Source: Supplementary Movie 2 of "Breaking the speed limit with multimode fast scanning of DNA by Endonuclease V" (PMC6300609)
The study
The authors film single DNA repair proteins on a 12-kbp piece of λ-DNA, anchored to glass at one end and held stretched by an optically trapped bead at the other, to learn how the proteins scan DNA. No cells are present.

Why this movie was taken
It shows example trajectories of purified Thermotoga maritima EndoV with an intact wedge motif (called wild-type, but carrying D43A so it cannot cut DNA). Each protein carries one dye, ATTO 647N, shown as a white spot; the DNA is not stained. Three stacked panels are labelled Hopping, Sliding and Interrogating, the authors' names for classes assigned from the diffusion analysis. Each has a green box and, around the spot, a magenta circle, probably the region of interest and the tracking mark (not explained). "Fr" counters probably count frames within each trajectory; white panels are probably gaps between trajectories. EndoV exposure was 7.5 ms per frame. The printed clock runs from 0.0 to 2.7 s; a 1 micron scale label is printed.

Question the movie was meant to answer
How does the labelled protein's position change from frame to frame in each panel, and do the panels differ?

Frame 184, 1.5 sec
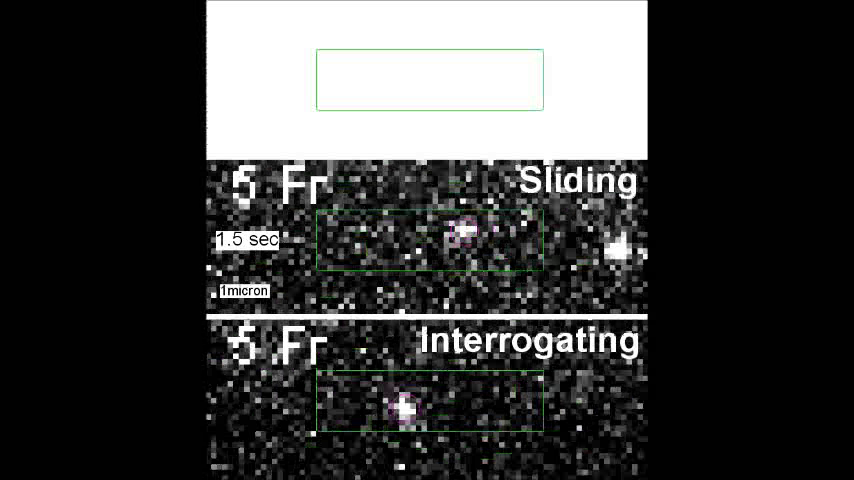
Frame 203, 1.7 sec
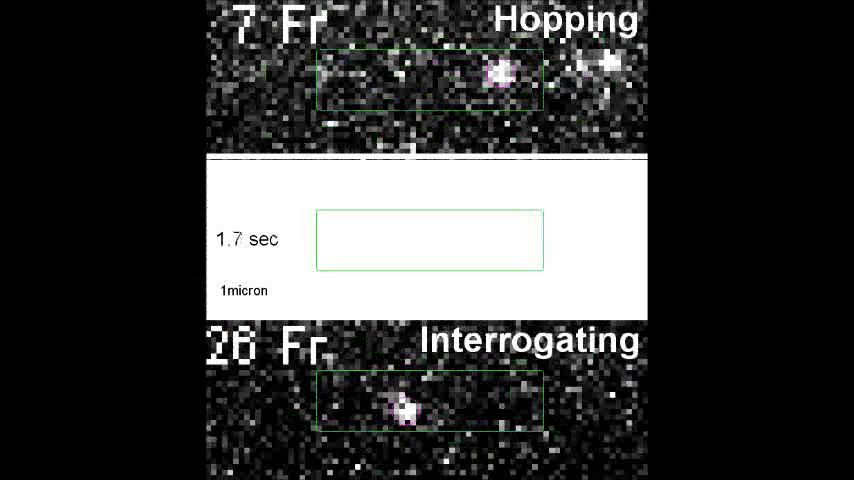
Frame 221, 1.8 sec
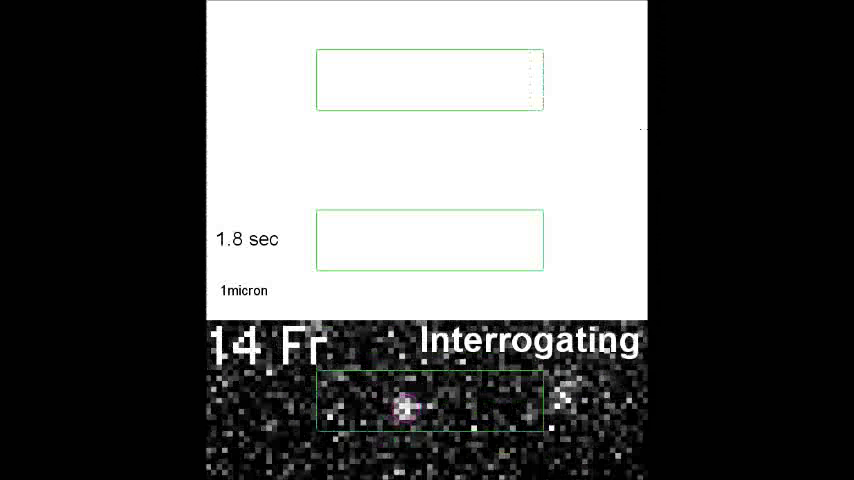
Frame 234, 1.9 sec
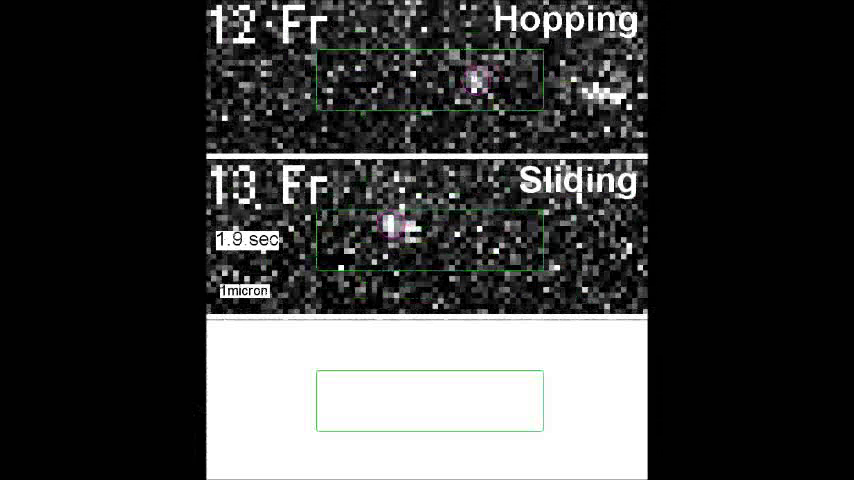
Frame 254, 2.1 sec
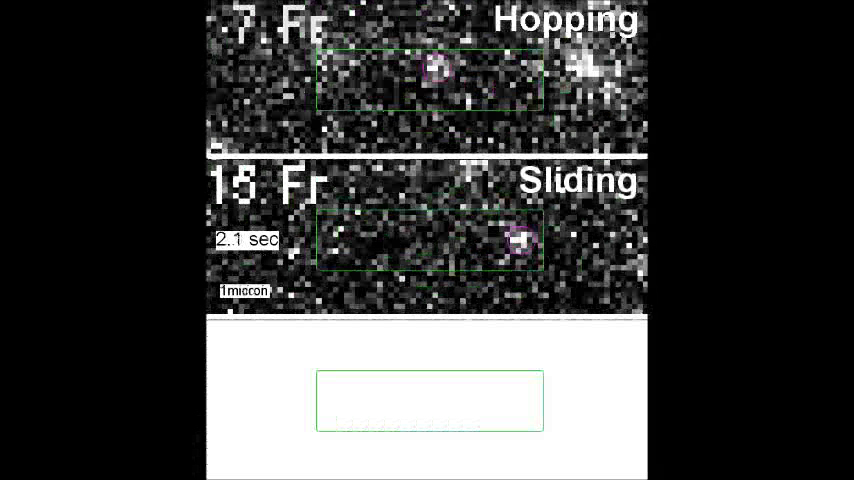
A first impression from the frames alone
Six successive held-EndoV clips occupy one position on the DNA. Seen in the kymograph and sheets: a band starts at about frame 180 and returns to the same place after every white gap until about frame 302, with only small jitter. Before that the held clips use only about three positions, each visited more than once; after it a new position appears on the same line. Independent molecules stopping at random along 12 kbp would not be expected to coincide like this. Inference: one EndoV held for a long time and cut into clips, a preferred sequence or structure (nick, damaged base, AT-rich tract), or sticking to glass beside the DNA. The first would mean the clips are not independent evidence for a class; the second would be biologically new.

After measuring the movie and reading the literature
Six still EndoV clips share one place
Six short clips of a motionless DNA-repair protein all sit at one place; two of the six are shown to be consecutive pieces of one longer stop, the other four could not be traced, and three tracks in the other movie stop at the same coordinates and come back there, which suggests but does not prove a local trap on or beside that DNA.

What is untested comes first: nobody moved the DNA during a hold, the clips carry no DNA identity, and the deposited tracks could not be reached. The cause of the hold is therefore inference.

The observation itself is right. 6 of 6 clips (7-12) lie at x 204.9-206.2 and y 38.2-38.9 px, about 25 nm apart, while moving proteins range over well over 100 px. The movie runs twice as long as the stills, and later holds coincide too, four clips at 218.7 px and three near 245 px.

Why do they coincide? Camera noise away from the spot identifies each raw frame, so clips can be traced into Supplementary Movie 1; true matches reach r 0.92-0.98, others about 0.3. 2 of the 6, clips 7 and 8, are consecutive parts of one hold. In the next block 6 of 10 clips come from one trajectory, four from a single hold and shown out of time order. Several clips in this panel are thus one molecule standing still and cannot be counted as independent stops. What ended each clip is not established: in simulation, localisation error of 23-28 nm cuts holds into such lengths, but 20 nm rarely does, and the measured error spans 17-29 nm.

4 of the 6 clips match no kept Movie 1 frame. Three Movie 1 stretches on the same line hold at 203-210 px, and all three show a later visit. This favours a local trap, but only if they share one DNA, which rests on equal coordinates. Two other trajectories with nearly the same y behave differently: one holds at 218.7 and 250 px, the other passes 206 px to 186 px. Only every fourth frame was seen, so a swap between molecules at the start of the 1533 hold is possible.

The kind of trap is open. About 6 of 6 departures go right and nothing lies left of 200 px in these stretches, as at an anchored end; yet the bead looks too close for 12 kbp and other trajectories go further left, as for an interior lesion, nick or mismatch. Transient capture by glass remains possible, since tracks within 200 nm of the DNA are accepted.

The paper says confinement is at 'randomly distributed locations'; Fig. 2a shows one hold, and nothing I read plots hold positions. Figs 3 and 4 were known from captions only. Revisited pause sites are known for XPA (PMC7069974). What is left is a caution about counting clips, and one candidate EndoV trap.

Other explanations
A) One long hold cut into all six clips: shown for 2 of 6; the other 4 match no kept frame of that trajectory, though an unshown neighbouring recording is possible. As the whole explanation, about 25%.
If there is a trap, split as follows:
b) DNA end at the glass anchor, about 35%. For: in the 3 stretches the left limit is 200-202 px and about 6 of 6 departures go right (every 4th frame). Against: the bead glow is only about 180 px away, seemingly short for 12 kbp plus bead radius, and other trajectories reach 163-186 px.
c) Lesion, nick or mismatch in this PCR-made molecule, about 35%: fits EndoV's known substrates and revisiting; untested here.
d) Normal sequence preference, about 10%: would have to recur on many oriented DNAs; other clips hold at 218.7, 245, 264, 288 and 300 px, mildly against, but orientation and offset are unknown.
e) Transient capture by glass beside the DNA, about 20%: the filter accepts 200 nm either side and the held y is within about 1 px of the moving y, so it is not excluded. A permanently stuck spot is disfavoured because the authors keep only tracks that move at least 300 nm and the tracked spot moves before and after the hold.
f) Cropping or alignment coincidence of different DNAs: excluded for clips 7-8; unlikely but not excluded for 9-12.

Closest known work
PMC7069974 (opened in passages), the nearest: motile XPA on λ-DNA 'appeared to prefer and return to certain positions'; pause sites rise with UV dose, and on undamaged λ most particles pause at one. Same: a repair protein pausing repeatedly at one place. Differs: XPA, quantum dots, pauses of at least 5 s, a damage-dose test. Left as new: only that the same kind of behaviour is visible for EndoV at one place, and that several published 'interrogation' clips are pieces of one hold.
PMC6300609 (opened; the source): says locations are random; no positional analysis found.
PMC8282808 (opened in passages): same group, AlkD/AlkF against EndoV and OGG1; no hold positions in the passages read.
PMC8602339 (not opened; listed): review.

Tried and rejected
First frame matching failed: white gap frames gave false hits, then only the first Movie 1 trajectory was searched, without a positive control. Redone on the raw camera-pixel grid over the whole movie: clear matches at zero shift.
Localisation noise as the cause of the cuts: for a static spot under the 5-frame window and 2 kBT threshold, simulated runs average 61 frames at 23 nm error and 21 at 28 nm, but 176 at 20 nm. Measured SD is 17-29 nm depending on clip and assumed scale, so several clips are too steady to be cut often by noise alone; at 49 px per micron only clip 12 crosses the threshold (2 of 8 windows). Cause of the cuts not established.
Movie 1's longest hold at this place (frames 1-193) supplied none of the Movie 2 clips, so the clips are a selection.
Bead glow and mean images could not assign data sets.
Movie 1 797-1473 seems to join several trajectories without a gap, judged from y jumps, so the limits of the 1270-1473 stretch are inferred.
Checks failed for memory.

